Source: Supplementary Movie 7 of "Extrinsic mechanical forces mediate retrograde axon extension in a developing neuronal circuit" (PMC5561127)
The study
The authors film living zebrafish embryos between about the 12- and 24-somite stages, while the olfactory placode, a cluster of early neurons beside the brain, takes shape. They track its cells and perturb their cytoskeleton to ask what moves them and how their first axons form.

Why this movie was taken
It is part of the description of actomyosin in individual moving placode cells. Cells from a ßactin:myosinII-GFP donor injected with mbCherry mRNA were transplanted into an unlabelled wild-type host, so only scattered cells are visible. Green is myosin II-GFP; magenta is mbCherry, marking membranes. From the text these should be anterior placode cells, but the full caption was not available. Single panel, confocal, probably a dorsal view; the side labelled "brain" is the brain, and the dashed line on the first frame probably marks its surface. The printed clock runs from 0 to 390 min; the paper gives 10 min between frames. Scale bar probably 10 µm, as in the matching figure.

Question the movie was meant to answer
Where is myosin II in these cells, and does its distribution change as they move?

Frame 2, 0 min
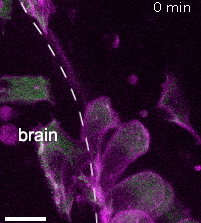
The olfactory placode is a cluster of early neurons that assembles against the forebrain. In other work its cells first converge along the brain's flank from both ends, then move laterally while trailing axons stay attached to the brain and lengthen behind them (PMC11666240). Non-muscle myosin II pulls on actin filaments, so where it concentrates can hint at where a cell contracts: at the rear to push the body forward, at the front to pull it, or around the whole cortex to keep the cell taut. Localisation alone does not measure force. The transplant lets myosin be assigned to single cells, because the dark space around them is probably filled with unlabelled host cells rather than empty.

At the start, several probable placode cells are already polarised. Their rounded bodies lie away from the brain, and they taper into narrow processes that gather at its surface, where mbCherry is strongest, probably because many membranes are packed together. Another cell further along the brain's edge sends a long, thin process along that border toward this group, and could be an anterior cell on its way in. Myosin II is diffuse but much stronger in the outer part of each placode body than in its brain-side half, where a dark, probably nuclear region lies; this may simply be where the cytoplasm is. A small cortical focus marks the placode cell nearest the long process. Cells on the brain side show stronger signal along some edges. One frame cannot show who is moving.

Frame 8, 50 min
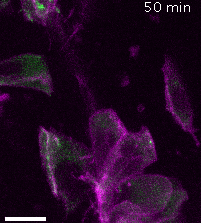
The placode cells keep their tips against the brain while their bodies reshape, and myosin II works in brief cortical pulses rather than holding a fixed front or rear pole. In the second placode cell, a focus appears on the outer cortex by 10 min, fades, and a small one is there again at 40–50 min as that end turns angular. Myosin also flares where the tapered processes converge, at 10 and 30 min. Such foci probably mark short-lived local actomyosin contraction, though 10-min sampling and a shifting focal plane could miss or mimic some. The gap between the two upper bodies closes by 50 min, so they now pack side by side, with little net travel.

The long process along the brain's edge persists but looks fainter and patchier, with fine protrusions near its cell, which probably explore the surroundings. The probable anterior cells at its origin carry the brightest myosin at 40–50 min, first as a streak beside the brain and then as scattered cortical clusters, so strong local actomyosin is already present before their bodies come into view. In the brain-side cells, myosin often lines the edge facing away from the placode.

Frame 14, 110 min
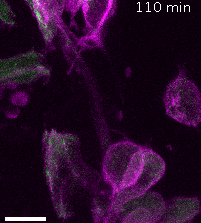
The placode cells are moving as a group along the brain's flank, away from the cells at the origin of the long process. The two upper bodies shift by several micrometres and their lower neighbours by less, while the adjacent brain-side cells barely move, so whole-embryo drift is an unlikely explanation.

Myosin II stays on the second placode cell's outer cortex longer than a brief pulse: small foci at 60–70 min strengthen at its angular corners by 80–90 min, then fade as this end smooths. That fits local rear contraction drawing the body in, but its neighbour moves without a matching focus. Myosin flares once more where the tapered processes meet the brain at 60 min, and gathers at one end of the adjacent brain-side cell from then to 100 min. Both placode bodies look rounder at 110 min, though a focal shift could contribute.

Further along the brain, mbCherry-rich cells advance behind filopodia and a broad foot beside the long process, probably later anterior arrivals. Beside them, the cell nearest the brain builds a myosin streak along its brain-facing edge by 100–110 min, while the long process itself stays extended and low in myosin. The isolated lateral cell, elongated until 100 min, abruptly rounds up at 110 min, possibly to divide.

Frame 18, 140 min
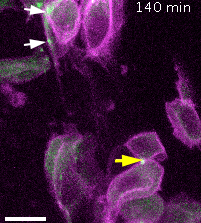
One of the upper placode cells probably divides. Its body is nearly spherical, about 10 µm across, at 110–120 min; by 130 min two smaller bodies lie along the flank in its place, with myosin II gathering where they meet, and by 140 min this focus is sharp, at the authors' second type of arrow. The rounding I noted at 110 min was therefore probably mitotic. No full-sized round cell is left behind and the two bodies together roughly match its volume, which fits a contractile ring between daughters better than a neighbour entering focus, though nothing here labels chromosomes.

The isolated lateral cell may be dividing too. It stays spherical at 120 min, tethered by a thin fibre like the retraction fibres of rounded mitotic cells (PMC7614879). By 130 min its body is a smaller oval further along, and by 140 min a second small body emerges along the fibre.

The rounded bodies of the probable anterior cells come into view behind their feet. In the one nearest the brain, the brain-facing myosin breaks into two bright foci near the tip at 120 min, weakens there by 130 min and lines that edge again at 140 min, with foci along a thin process. Contraction there may pulse, but it returns to the brain-facing side. The long process becomes barely detectable, through retraction or loss of focus.

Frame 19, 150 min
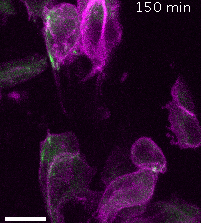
The probable anterior cell nearest the brain advances while myosin II concentrates on its brain-side cortex. The 140 min foci give way to a bright streak where the body tapers into its thin process, with a smaller focus elsewhere along its front. The body's leading edge moves about 3 µm toward the placode group and the process remains extended. Contraction here might help draw the body along its process, but its neighbour extends forked protrusions without a comparable streak, so myosin at the front is not general.

In the possible dividing pair, the upper body rounds and the myosin focus persists at the now narrower contact, though nearer its outer side. This still fits late cytokinesis, without excluding a contractile contact between neighbours.

In the lateral group, a sharp membrane now separates two bodies that begin to put out short protrusions. A single round cell stood there at 120 min, so division followed by respreading is the likeliest reading, although a focal shift could contribute.

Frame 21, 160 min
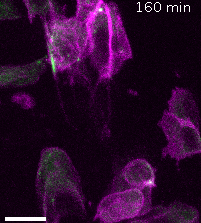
The probable anterior cell nearest the brain keeps myosin II at the base of its process while its body shortens and advances. The streak marked at 150 min persists, sharpens and moves about 2 µm with the front; the rear moves about 4 µm without a clear myosin focus. Front contraction might help draw the body forward, but the pattern cannot exclude push from cells behind. Its neighbour also advances, yet has its bright focus at the rear apex, so myosin's position differs between moving cells.

Both cells' fine processes reach about 4 µm further. The placode bodies and the visible top of the brain-side cell beside them move a similar distance the same way, and the lateral pair nearly as far, while the brain cell level with the anterior group shifts only about 1 µm. Much of this step may therefore be tissue movement shared along the flank, with the processes growing or being stretched by it. The anterior bodies do not close the gap.

The possible daughters round up, with myosin persisting at the outer edge of their contact. The adjacent placode cell loses its sharp brain-side myosin, though its changed outline suggests a focal shift.

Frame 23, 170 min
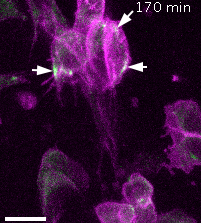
The probable anterior cell nearest the brain shortens toward its front as myosin II spreads there: the streak at the process base persists, new foci line the front cortex, and the rear advances about 3 µm while the front gains about 1 µm. Its long process drops from view as short filopodia fan out, through retraction or a focal shift. The outermost neighbour carries myosin at two places at once, both marked by the authors' arrows: a bright streak on its lateral cortex toward the front, where its corner smooths, and a weaker focus at its rear. The middle cell keeps a rear focus. Myosin therefore still has no common pole in these moving cells.

The neighbours' processes now appear as a bundle that almost reaches the placode, about 10 µm further than before, outpacing the placode's roughly 4 µm shift. Growth is likely, though focus may exaggerate it. The lateral pair moves similarly, supporting shared tissue movement.

The possible daughter's myosin-rich contact now seems to be with a different lower cell. A focus that lasts some 40 min and changes partner is more than a closing contractile ring, so contraction at a contact between neighbours has probably taken over, or a focal shift has changed which cells are seen.

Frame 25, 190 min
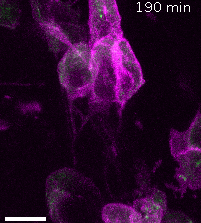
The anterior cells lose their strong cortical myosin II while their bodies keep advancing, so sustained bright myosin at one pole is not needed for this step. In the cell nearest the brain, the front foci are largely gone by 180 min, leaving small foci at its rear and beside its front; by 190 min its myosin is mostly diffuse and the body rounder, as expected if cortical contraction comes in pulses. Across the group this diffuse signal is about twice as strong in the rear halves as in the front. The filopodial fan gives way to one thin process about 16 µm long, through extension or return to focus, while the neighbours' bundle fades into fragments.

The outermost cell loses its lateral streak too, and its corner becomes pointed again, consistent with local relaxation.

The anterior bodies move about 4–5 µm. They close on the broad placode cell beside the brain, whose visible top barely shifts, but not on the rounded possible daughter, which moves about as far as they do. The adjacent brain-side cell and the lateral pair shift similarly, so tissue movement or drift could account for much of this advance. In the placode, the sharp contact focus persists at 180 min, then breaks into scattered foci, perhaps through a focal shift.

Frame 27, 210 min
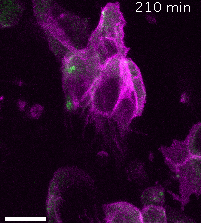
The anterior cells now clearly close on the placode. The middle body advances about 3 µm at its front and 5 µm at its rear, while the placode bodies and the adjacent brain-side cell barely shift. Drift shared with the placode therefore cannot explain this step, although the lateral pair moves about 2 µm the same way.

Myosin II returns in the cell nearest the brain. A focus within its front half at 200 min gives way to one in its rear half by 210 min, while weak signal at its process base becomes a bright patch at the front, brain-side corner; the authors' arrows mark this rear and front pair together. This cell advances only about 2 µm, whereas its faster middle neighbour has no bright focus, so bright myosin does not track speed. Away from foci, the group's diffuse myosin is about three times stronger in the rear halves than in the front, against 1.2 times for mbCherry, probably because dark nuclei fill the front. A follower's tapered rear comes into view with a small focus, so rear contraction or pushing from behind remain possible.

The outermost cell's corner smooths without a lateral focus, weakening my earlier link to local contraction. Long processes fade into short filopodia, through retraction or focus.

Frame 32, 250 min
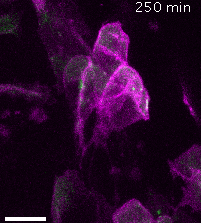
The anterior cells keep closing on the placode, and those nearest the brain become teardrops. Their bodies taper into processes reaching roughly 10 µm beyond the blunt front of 210 min, almost to the brain-side cell beside the placode, which barely moves; a focal shift could exaggerate this growth. A fine thread spans the remaining gap at 240 min, and the facing placode cell becomes pointed, perhaps through contact.

The follower shortens as its rear rounds and advances about 5 µm, against 2–3 µm for the bodies ahead. A myosin focus stays on its rear cortex, toward the brain side, through 240 min, while most of this advance takes place, and is gone by 250 min. This fits local contraction helping to draw the rear in, without proving it.

Elsewhere myosin II foci keep relocating: to the middle cell's front at 220 min, the brain-side edge at 230 min, and a cell–cell border by 250 min. The outermost cell is steadier, gaining lateral foci from 230 min that become a streak along a straightened edge, consistent with tension.

Two outlines now separate near the brain, so what I called the cell nearest the brain may be two overlapping cells.

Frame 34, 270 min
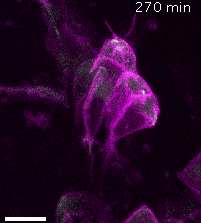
The follower cell at the rear of the anterior group pulls in its trailing end. Its ragged rear advances about 1 µm by 260 min, then 2–3 µm by 270 min, becoming a smooth dome trailing two fine threads. Their tips lie near the cell's former rear, so they are probably retraction fibres, although new filopodia are possible. Myosin II brightens at their base by 270 min, so rear contraction may contribute, but the order within this step is unresolved.

The bodies ahead advance only about 2 µm, so the follower compacts against them. The placode and lateral cells shift similarly, so closing on the placode has largely paused. The group's slight shift away from the brain is also shared, suggesting tissue movement or drift.

The outermost cell loses its lateral myosin streak by 260 min as that edge bulges, supporting local tension; weaker corner foci return later. The teardrop's myosin moves rearward, then a weak streak appears at its process base. A sharp membrane now crosses the outer bodies beside a myosin focus, perhaps through division or a focal shift.

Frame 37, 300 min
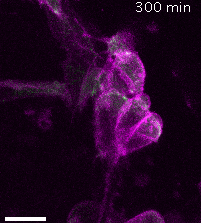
The anterior group resumes closing on the placode, its bodies advancing about 4 µm while the nearest placode cell shifts roughly 1 µm. The teardrop cell shortens as its rear advances about 5 µm and its front becomes blunt. Its narrow process disappears while another, emerging where the neighbouring cells taper together, extends across the gap from 280 min and reaches the level of the brain-side cell by 290–300 min. This could be growth, or one process entering focus as the other leaves.

Myosin II now shows a more shared rear bias: by 290 min foci mark the rears of the teardrop and middle cells, and the outermost cell keeps a lateral-rear patch that becomes an arc. Rear contraction may help, but the teardrop's largest rear shift precedes its bright focus. A rounded bulge stands beside the middle cell's focus at 290 and 300 min, and another forms on the outermost cell by 300 min. They resemble blebs driven by cortical tension, but classical blebs retract within a minute or two (PMC4632591), so a bulge seen in two frames would have to be unusually slow, renewed, or a part of the cell entering focus.

The follower loses its trailing fibres by 280 min, then pulls forward.

The sharp outer membrane persists as a long boundary without a lasting myosin focus, which favours neighbouring cells over division.

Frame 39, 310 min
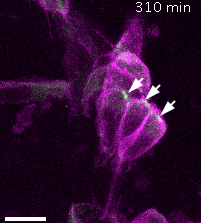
Three neighbouring anterior cells now share a rear bias in myosin II, at the authors' three arrows. In the teardrop, the weak shoulder focus of 300 min sharpens into a short bright streak. The middle cell gains one along its rear cortex, and the outermost cell's lateral arc gives way to a streak nearer its rear.

The middle and outermost cells' rounded bulges have flattened beside these streaks. In other cells, myosin is thought to contract the cortex that re-forms inside a bleb and pull it back, usually within one or two minutes (PMC4632591). Cortical contraction could be flattening these longer-lasting bulges in a similar way while also drawing in the rear; a focal shift could also remove them.

The enrichment brings no large advance yet. Rears shift about 1 µm or less, while the shared taper moves roughly 1–2 µm toward a nearly stationary placode and the outermost cell becomes a smooth wedge. The process still reaches the brain-side cell. Contraction may therefore reshape bodies before moving them, or simply keep the cortex taut. Behind the follower, a longer tapered cell comes into view, probably through focus.

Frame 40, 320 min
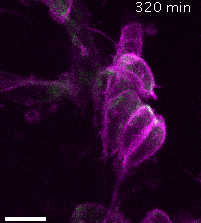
The middle anterior cell pulls its rear in while keeping myosin II there, so this step is the closest match yet to rear contraction driving movement. Its 310 min streak persists, brightens and narrows at the rear apex, which advances about 1.5–2 µm toward the placode. The shared taper gains about 1 µm. The sideways shift away from the brain also appears in the placode and brain-side cells, so that component is probably tissue movement or drift.

The neighbours do not follow the same pattern. The teardrop loses its streak and its rear shoulder rounds out with little advance, consistent with local relaxation. In the outermost cell, myosin gathers beside the middle cell's border, inside a newly rounded rear bulge; this could be a bleb lifting off the cortex, or a focal shift.

A gap opens laterally between the follower and the middle cell's rear. The follower grows pointed protrusions there with faint myosin at their base, perhaps stretched remnants of contact or new filopodia.

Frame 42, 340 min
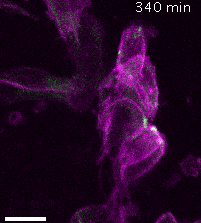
The middle and outermost anterior cells retract their rears together while myosin II stays there, extending the match between rear contraction and movement to a second cell. The middle cell's apex advances about 5 µm over two similar steps, keeping a bright focus throughout. In the outermost cell, the focus already beside the middle cell's border at 320 min brightens as the rear bulge flattens by 330 min, which fits contraction flattening it, and its rear then moves a similar distance. Both bodies become shorter and broader because their shared taper gains only about 3 µm. The nearby brain-side cell shifts about 1 µm, so drift cannot explain the closing.

The teardrop's rear advances about 2 µm before myosin appears at its lateral corner at 340 min, so a bright focus is not required at the start. The follower loses its pointed protrusions and stretches forward into the gap, keeping the group connected. Behind it, the tapered cell gains myosin foci without its rear advancing yet. The single process becomes several strands by 330 min, then a broader membrane bridge, through convergence, growth or focus.

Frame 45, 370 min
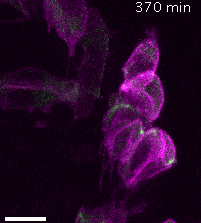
The rear of the anterior group catches up while its front nearly stalls, so the cells shorten and stack like overlapping tiles. The teardrop's rear advances about 5 µm with the myosin II focus kept at its lateral corner throughout, which fits sustained local contraction helping to draw it in. In a follower behind it, scattered myosin at 360 min becomes an arc along the rounded rear cortex as this edge moves about 4 µm by 370 min, though overlapping outlines make the match uncertain.

Other cells differ. The middle cell's rear focus weakens as its advance stops, and the outermost cell's myosin slides to its lateral corner, which sharpens. The last tapered cell loses its foci by 350 min, then draws its rear in about 3 µm, trailing a faint tuft.

The front gains only about 2 µm, about half of it shared with the placode. The membrane bridge separates into thin strands and dims by 370 min, through retraction or focus, but faint membrane still spans the gap, so the link is weakened rather than clearly lost.

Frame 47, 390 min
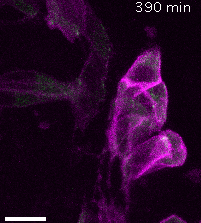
The rear of the anterior group keeps compacting: the last tapered cell advances about 2 µm against the followers. Its rear tuft stays behind and looks separate by 390 min, probably a membrane remnant, though a connecting thread could be out of focus. This cell moves without a lasting bright myosin II focus.

Elsewhere myosin remains pulsatile. The follower's arc vanishes by 380 min as a focus flares at a brain-side junction, then that fades too. The teardrop's lateral-corner focus weakens at 380 min and is gone by 390 min. The middle cell keeps its rear focus, but its body and the outermost one mainly shift 1–2 µm away from the brain. The outermost cell's bright corner focus is replaced at 380 min by one further inward, near its border with the middle cell, and both are gone by 390 min as its outline rounds, consistent with local relaxation. Across the movie, rear enrichment accompanies several retractions, but it is intermittent and not required for every step.

Several processes stand out again across the gap to the placode by 390 min, through extension or return to focus.

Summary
The olfactory placode assembles as early neurons gather along the forebrain. In this movie, tapered placode cells keep their tips at the brain at the start, then move as a group along its flank by 110 min. Probable anterior cells arrive behind them, extending filopodia and long processes ahead of their bodies. Much of the advance at 150–190 min is shared with placode, lateral and some brain-side cells, so tissue movement or drift contributes. From about 200 min the anterior cells clearly close on the placode, pause around 260–270 min, then resume. Their bodies shorten and stack as rears catch up with slower fronts (330–390 min), and the gap to visible placode cells roughly halves from 210 to 390 min.

Myosin II, which contracts actin networks, appears as changing cortical foci over a diffuse pool. In the anterior cell nearest the brain, foci return to the brain-facing edge or front between 100 and 170 min. Rear foci appear in neighbours at 160–170 min, one cell has front and rear foci together at 210 min, and three neighbouring cells share rear foci at 310 min. Rear foci then accompany retraction in two of them through 340 min. Focal shifts make some shapes and identities uncertain.

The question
The movie answers the question partly. Myosin II is diffuse in the cell bodies and concentrates intermittently at the cortex, cell–cell borders and process bases. The diffuse pool is itself uneven: in the anterior group it is about two to three times stronger in the rear halves for much of 150–370 min, probably because nuclei fill the front. The foci do change place, and the authors' arrows follow them: brain-facing or front at 140–150 min, front, lateral and rear at 170 min, front and rear in one cell at 210 min, and three rears at 310 min. The middle cell gives the best match, keeping a rear focus while its rear advances at 320–340 min; a follower does something similar at 210–240 min. However, the teardrop starts advancing before its focus at 340 min, and other cells move without one. Rear contraction may assist some steps, but no fixed pole is established. Localisation alone cannot separate active contraction from pushing by neighbours or pulling by the tissue. The paper's companion movie of lateral movement differs: there the arrows mark myosin near the brain-attached tips of the processes.

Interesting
First, rounded rear bulges appear at 290–300 min and flatten beside myosin streaks at 310 and 330 min. They resemble blebs, so some rear myosin could reshape the cortex rather than propel the cell, but one lasts across two frames, whereas classical blebs retract in a minute or two (PMC4632591). I am unsure; faster volumetric imaging of membrane, actin and myosin would show the order.

Second, the anterior processes repeatedly span the gap to the placode (240, 280–340 and 390 min). They point ahead of the moving bodies, unlike the trailing axons known from the later lateral movement (PMC11666240). They could guide or tether the cells, or be early neurites. Their presence is fairly clear, but contact and function are not. Laser-cutting them and measuring recoil and body movement would test tethering; neurite markers would test identity.

Third, a placode cell rounds at 110–120 min and is replaced by two smaller bodies, with a myosin focus between them by 130 min that is sharp at 140 min. The isolated lateral cell also rounds at 110–120 min and becomes two bodies by 150 min. Both probably divide, so cells may still divide while the placode assembles around them. My confidence is moderate, because the placode focus later lies at another contact; nuclear labelling with three-dimensional tracking would settle it.

